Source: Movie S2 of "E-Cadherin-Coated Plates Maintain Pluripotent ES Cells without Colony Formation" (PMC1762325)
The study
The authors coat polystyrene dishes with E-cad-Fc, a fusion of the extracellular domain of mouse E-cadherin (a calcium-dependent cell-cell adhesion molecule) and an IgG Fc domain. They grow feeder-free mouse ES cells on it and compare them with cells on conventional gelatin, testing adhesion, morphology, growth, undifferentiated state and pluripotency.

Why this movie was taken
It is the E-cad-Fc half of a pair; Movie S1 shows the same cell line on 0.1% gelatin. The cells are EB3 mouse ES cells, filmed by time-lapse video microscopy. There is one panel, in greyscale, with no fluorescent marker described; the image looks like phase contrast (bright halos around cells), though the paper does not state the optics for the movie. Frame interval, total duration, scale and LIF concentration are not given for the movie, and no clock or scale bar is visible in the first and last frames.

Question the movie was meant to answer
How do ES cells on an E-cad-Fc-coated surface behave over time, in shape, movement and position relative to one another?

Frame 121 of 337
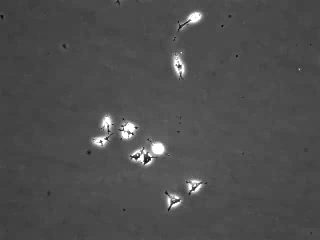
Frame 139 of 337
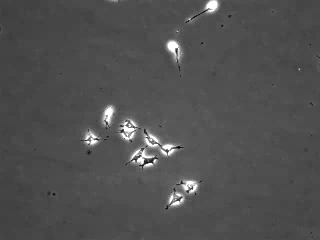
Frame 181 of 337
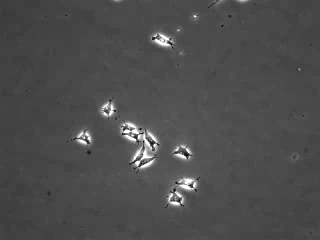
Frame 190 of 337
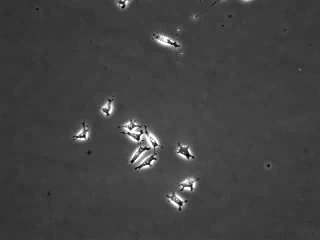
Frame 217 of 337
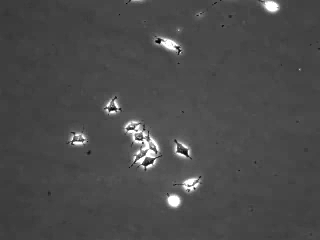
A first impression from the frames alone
Cells that stay in the cluster tend to return to mitosis sooner than cells that leave. The original pair gives a natural comparison because both mothers are spheres together at about frame 106. The daughters that stay pressed together in the chain round up at about 265 and 269, roughly 160 frames later. The daughters that part and live alone round at about 280 and 295, roughly 174 and 189 frames later. All five chain members take about 159 to 168 frames from the mother's rounding to their own. Most of the others take about 171 to 207, but the solitary daughter of the fourth founder takes about 162 and is a clear exception. Contact might shorten the cycle, which would be notable on a coat said to replace cell-cell cohesion. Family differences and birth time are confounded with contact, so this is a hypothesis.

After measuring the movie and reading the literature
Faster cycling in the cluster, probably family likeness
Five stem cells that stayed in the cluster divided a little sooner on average than six others, but sisters share their timing and, in the one sister pair split between cluster and solitary life, the solitary cell divided slightly first, so touching cannot be credited.

When mouse ES cells divide on an E-cadherin coat, some sisters stay side by side and others walk apart. The first reader noticed that cells in the central chain seem to re-enter mitosis sooner and asked whether contact shortens the cycle. The test this needs, many sister pairs with different contact histories, cannot be run: one pair of five qualifies, and it goes the wrong way by two images.

The timings are real. The film stores each image three times, so every time is good to about three file frames. The two mothers of the close pair round in the same image, 103. One mother's daughters stay in the chain and round at 265 and 268; the other's part and round at 280 and 295. The five chain cells take 162-168 frames and the six others 159-207. Five of those six are slower than every chain cell; the sixth is the fastest of all. The mean gap is 19 frames, and 9.75 without the bottom family.

What causes the gap is untested. Cycle length runs in families: the sister intraclass correlation is 0.89, higher or equal in only 9 of 945 possible pairings. Contact runs in families too, because the tracked sisters share a fate in four of five pairs. The sample is therefore nearer six families than eleven cells, and a simulation with no contact effect gives this gap with two-sided p=0.15. The confounding cuts both ways: once chain and non-chain means are removed the sister correlation falls to 0.35, so part of the family likeness could itself come from contact. Measured contact correlates weakly and not significantly with cycle length (Spearman -0.28 to -0.38), somewhat more strongly when birth time is held constant; birth time alone correlates at -0.70.

In the fourth founder's family, the chain daughter is close to a neighbour for 73% of its cycle and her sister for none; the solitary sister rounds 3-9 frames earlier. This one pair argues against a large shortening, not against a modest one. The gelatin movie cannot help: its cells are in colonies and the frame interval is unknown.

The source paper times no divisions; its bulk assays show less BrdU uptake in packed cells. Sister ES cells on E-cadherin dishes are already known to have similar division intervals, and cycle length does not differ between colony centre and edge. E-cadherin ligation promoting proliferation has been reported in other cells.

Conclusion: a correctly read trend in eleven cells, most economically explained by family likeness, with a modest contact effect neither shown nor excluded.

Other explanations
1) Contact shortens the cycle (about 15%). For: 5 of 5 chain cells at 162-168; 5 of 6 others slower; matched F2 (162, 165) versus F1 (177, 192); sign stable to leaving out any family. Against: F4 solitary at 159 is the fastest of 11 and beats its chain sister; no contact correlation is significant; half the gap comes from the bottom family, whose sisters stay within 26 px for 86-88% of the time (but within 18 px only 21-22%). The paper reports lower proliferation in packed cells, at much higher density.
2) Birth time / adaptation to the dish (about 15% as main cause, probably contributory). For: Spearman birth-cycle -0.70, uncorrected p=0.018, and it fits F4 solitary. Against: F1 and F2 mothers rounded together but their families differ by 21 frames; birth time is a family property too; partialling it out strengthens the contact sign.
3) Reverse causation: poorly spread cells drift apart and cycle late (about 5%). For: F1-upper and the top daughter are tall and bright after division. Against: F4 solitary. Spreading was not measured.
4) Censoring: a cell born at 121 could still have shown a 216-frame cycle, so it does not explain the eleven; one solitary top daughter is missing.
5) Duplicated frames: a 3-frame step, far below the 21-frame F1/F2 gap, though close to the F4 difference.

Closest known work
Nearest: PMC5833898 (opened): mouse ES cells on E-cadherin-coated dishes, 76 sister pairs in maintenance medium; interdivision times more alike in sisters than in non-sisters (p<4e-10). Same substrate type and sister likeness; the passages read do not test contact.
PMC6541595 (opened, passages): FUCCI tracking of mouse ES cells; sister cycles strongly correlated, and no significant cycle-length difference between colony centre and periphery. Differs: colonies, where peripheral cells still touch.
PMC4320234 (opened): FUCCI mouse ES cells on E-cad-Fc, median cycle 16 h, 29 cells; not split by contact in the passages read.
PMC7018508 (opened, passages): lineage trees including mouse ES cells with long-range family correlations.
PMC5390311 (opened, passages): E-cadherin ligation raises proliferation of myosin-inhibited keratinocytes; it cites Liu et al. 2006 (PMC2063843, not available) for E-cadherin ligation stimulating proliferation at sub-confluent density.
Left as new: only an untested question, whether contact matters within ES sister pairs on E-cad-Fc.

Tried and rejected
Treating the 11 cells as independent (p=0.08): rejected as pseudoreplication. My own reading of the 0.89 sister correlation as proof of inheritance: narrowed, because it falls to 0.35 after removing chain/non-chain means. Calling the F4 pair decisive: withdrawn, its difference is 3-9 frames in one pair. Measuring from cytokinesis: same pattern (F4 solitary 150; chain 156-162; F1 171 and 186). Four contact cut-offs: same weak negative sign, none significant. The lost top daughter could not be identified with the bright cell that enters later at top right. Gelatin colony brightness was too noisy for exact cycles. The tracker may have swapped the F3 sisters; both have the same contact fraction and cycles one image apart.

